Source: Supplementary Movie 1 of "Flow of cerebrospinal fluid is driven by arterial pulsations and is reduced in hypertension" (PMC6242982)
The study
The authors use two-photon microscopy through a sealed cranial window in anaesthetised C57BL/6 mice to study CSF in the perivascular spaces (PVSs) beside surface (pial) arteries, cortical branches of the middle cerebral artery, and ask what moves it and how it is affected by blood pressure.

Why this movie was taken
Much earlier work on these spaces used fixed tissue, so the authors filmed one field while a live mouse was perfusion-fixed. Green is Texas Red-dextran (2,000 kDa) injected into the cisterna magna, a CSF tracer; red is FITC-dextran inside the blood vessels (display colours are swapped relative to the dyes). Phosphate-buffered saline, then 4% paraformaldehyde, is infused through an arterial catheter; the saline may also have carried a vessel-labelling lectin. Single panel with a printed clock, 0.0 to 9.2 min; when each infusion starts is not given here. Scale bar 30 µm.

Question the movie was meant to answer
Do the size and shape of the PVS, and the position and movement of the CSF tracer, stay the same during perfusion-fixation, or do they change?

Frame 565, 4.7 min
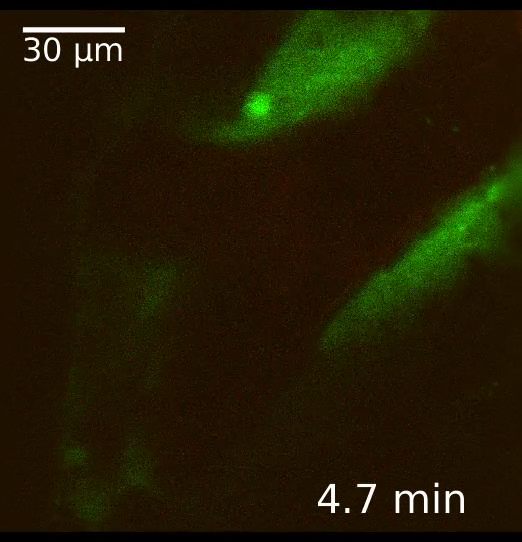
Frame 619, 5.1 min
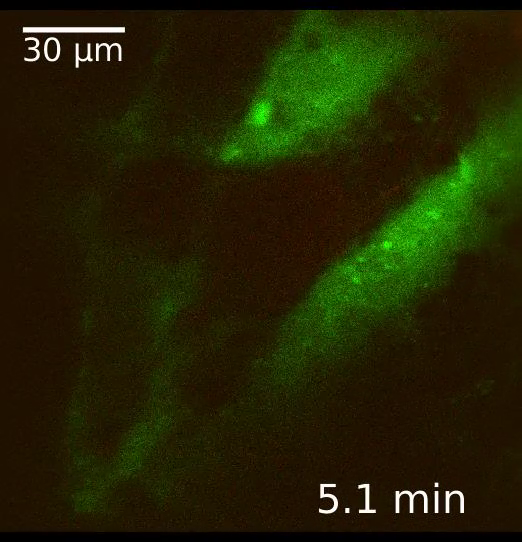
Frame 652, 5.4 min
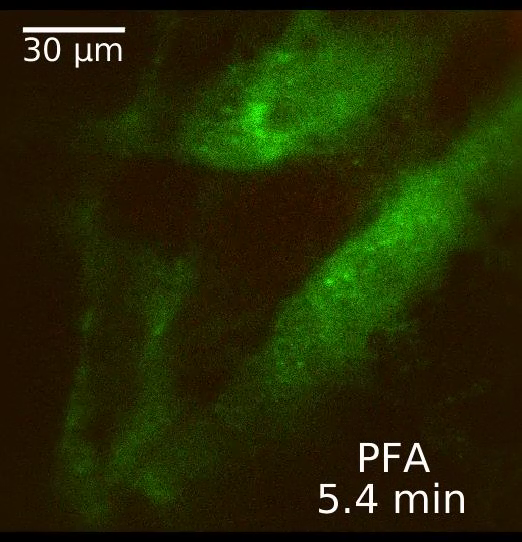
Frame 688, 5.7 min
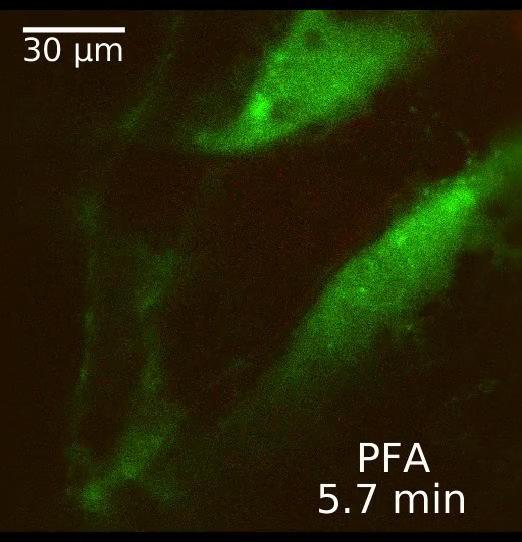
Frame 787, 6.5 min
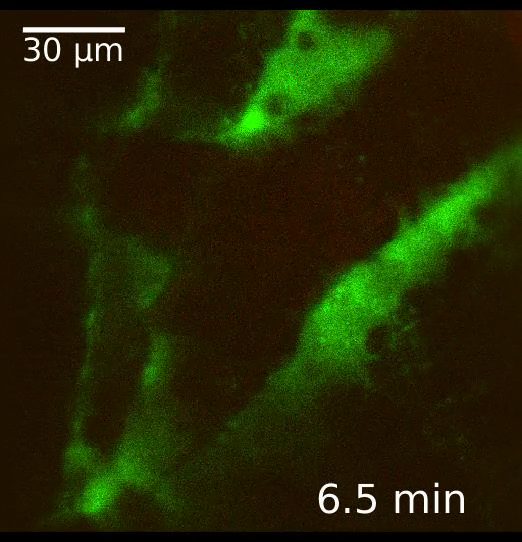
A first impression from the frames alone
Artery narrows to about half width and re-expands within about a minute, and narrowing starts before the PFA label. Seen: from about 4.95 min both artery-facing PVS borders move inward, tracer fills the vacated space and upper-PVS particles turn. The narrow state holds from about 5.2 to 5.45 min, then both borders move out again by about 6.1 min. The PFA label appears when narrowing is almost complete. Known: when living arteries change calibre, the PVS changes in the opposite sense. Inference: the trigger may be a pressure dip at the infusion switch, smooth muscle contracting to early fixative, or a spreading depolarization about 4.5 min after blood loss. The short, reversible course slightly favours a pressure dip. In any case, switching solutions may stir the tracer strongly before tissue is fixed.

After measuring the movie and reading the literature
Artery briefly shrinks, then reopens, during fixative switch
When the perfusate was changed from saline to fixative, the one filmed brain-surface artery narrowed to about half its width and largely reopened within about 0.9 min of clock time; the authors already describe the collapse and blame a pressure drop, but not the reopening.

What cannot be tested comes first: this film has no pressure trace, pump log, z-stack or saline-to-saline control, and it is the only fixation movie. The count is one event, one artery, one animal.

A mouse perfused with saline was being switched to fixative while a pial artery and its perivascular spaces were filmed. The first reader saw the artery narrow by half and reopen, starting before the fixative label. The pixels confirm this on 3 of 3 trunk lines. The gap between tracer borders fell from 46-53 to 21-31 µm, starting at 4.95-4.99 min and 90% complete by 5.12-5.17 min, just before the label at 5.18 min; reopening was 90% complete at 5.82 min, near the width before saline. Both walls moved; nothing similar occurs earlier. The exact narrow width depends on threshold, because tracer haze spreads over the lumen. The lower branch clearly takes part; in the left branch only one border clearly moves. None of 4 artery sites in two unperfused movies narrows.

A focal shift could mimic narrowing. Landmark correlation does fall and partly recover (0.96, 0.61, 0.75), so some focus change is likely. But a tissue speck stays visible with only 2-3 µm sideways shift, whereas the full effect would need about 20 µm of axial travel (geometry, inferred).

The most likely cause, inferred, is lost intraluminal pressure while perfusates were exchanged. Contraction to fixative fits less well, since narrowing leads the label and reverses under it. Spreading depolarisation can constrict arteries but leaves the coincidence with the switch unexplained.

The source already says this: its movie description attributes the collapse, on changing to PFA, to a drop in intraluminal pressure that redistributes tracer, and Fig. 2g appears to show the narrow phase. What I did not find in the text, Fig. 2 or supplements is the reopening. That matters modestly. The paper draws lasting artery collapse, whereas here the artery gap reopens before the perivascular space shrinks; its last width, 35-37 µm, is less secure. Haze over the lumen clears by 79-93% at 3 of 5 positions, but hardly or not at all at 2 of 5, where it was small, and all 5 end above their starting level. Some tracer may therefore stay in or on the wall, as the authors' fixed images show.

The figure clock is about three times shorter than the movie clock, so 'within about a minute' is uncertain. Saline-to-saline and saline-to-fixative switches with pressure recording and z-stacks would decide the cause.

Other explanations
(1) Focal-plane or brain shift making a round vessel look narrower, about 10% as the main cause: FOR, tracer haze over the lumen, landmark correlation falling and partly recovering (0.96, 0.61, 0.75) and new tissue detail; AGAINST, a chord of 21 µm in a round 46 µm vessel needs about a 20 µm axial excursion (geometry, inferred), while a tissue speck stays visible and the right patch moves only 2-3 µm. A z-stack, the first reader's refuting test, is not available. A contribution is likely. (2) Smooth-muscle contraction to early fixative, about 6%: FOR, close to the PFA switch; AGAINST, over 90% complete before the label and reopening while the PFA label is on. Label lag or early delivery cannot be excluded. (3) Spreading-depolarisation or ischaemic constriction, about 6%: FOR, depolarisation can constrict arteries and enlarge PVSs (PMC10390554); AGAINST, the coincidence with the switch and quick reversal; no electrical record. (4) Threshold, saturation, drift or duplicate frames as the whole effect: excluded.

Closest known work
Nearest opened: the source paper, PMC6242982 (description file). Same event, same cause. Left as new: only the reopening, the measured widths and times, and the lead over the label, in 1 movie. PMC6338719 (opened): tracer spreads along PVSs after death, also after cardioperfusion; in the passages read, no artery calibre and no saline-to-fixative switch. PMC10390554 (opened): model in which spreading depolarisation narrows arteries and enlarges PVSs; same reciprocal geometry, different trigger. PMC10351203 (opened): cites the source for PVS change with death and fixation. PMC4198293 (opened): pressure-diameter study of rat middle cerebral artery, starting at 20 mmHg, no near-zero value. PMC7375109 (Mestre 2020) could not be opened. PMC12927245, PVS size versus dilatation under hypercapnia: seen in search only.

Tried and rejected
Drift (both borders move), repeated frames, saturation as full explanations. Relative threshold as the whole effect is rejected, but the narrow width does depend on threshold. Landmark patch 'topleft' discarded because the printed scale bar dominates it, 'tissueR2' because it includes moving PVS border; 'leftband' and 'spots' lose correlation and cannot prove stable focus. A faint step in lumen red near 4.3 min was not pursued. The paper was opened at a check, in the same session as early measurements, so the interpretation was not blind to it. Not run: particle tracking, branch widths, comparison with a near-zero-pressure diameter. My first draft overstated agreement of both branches and gave tracer clearing only for the positions where it cleared; both are corrected here.

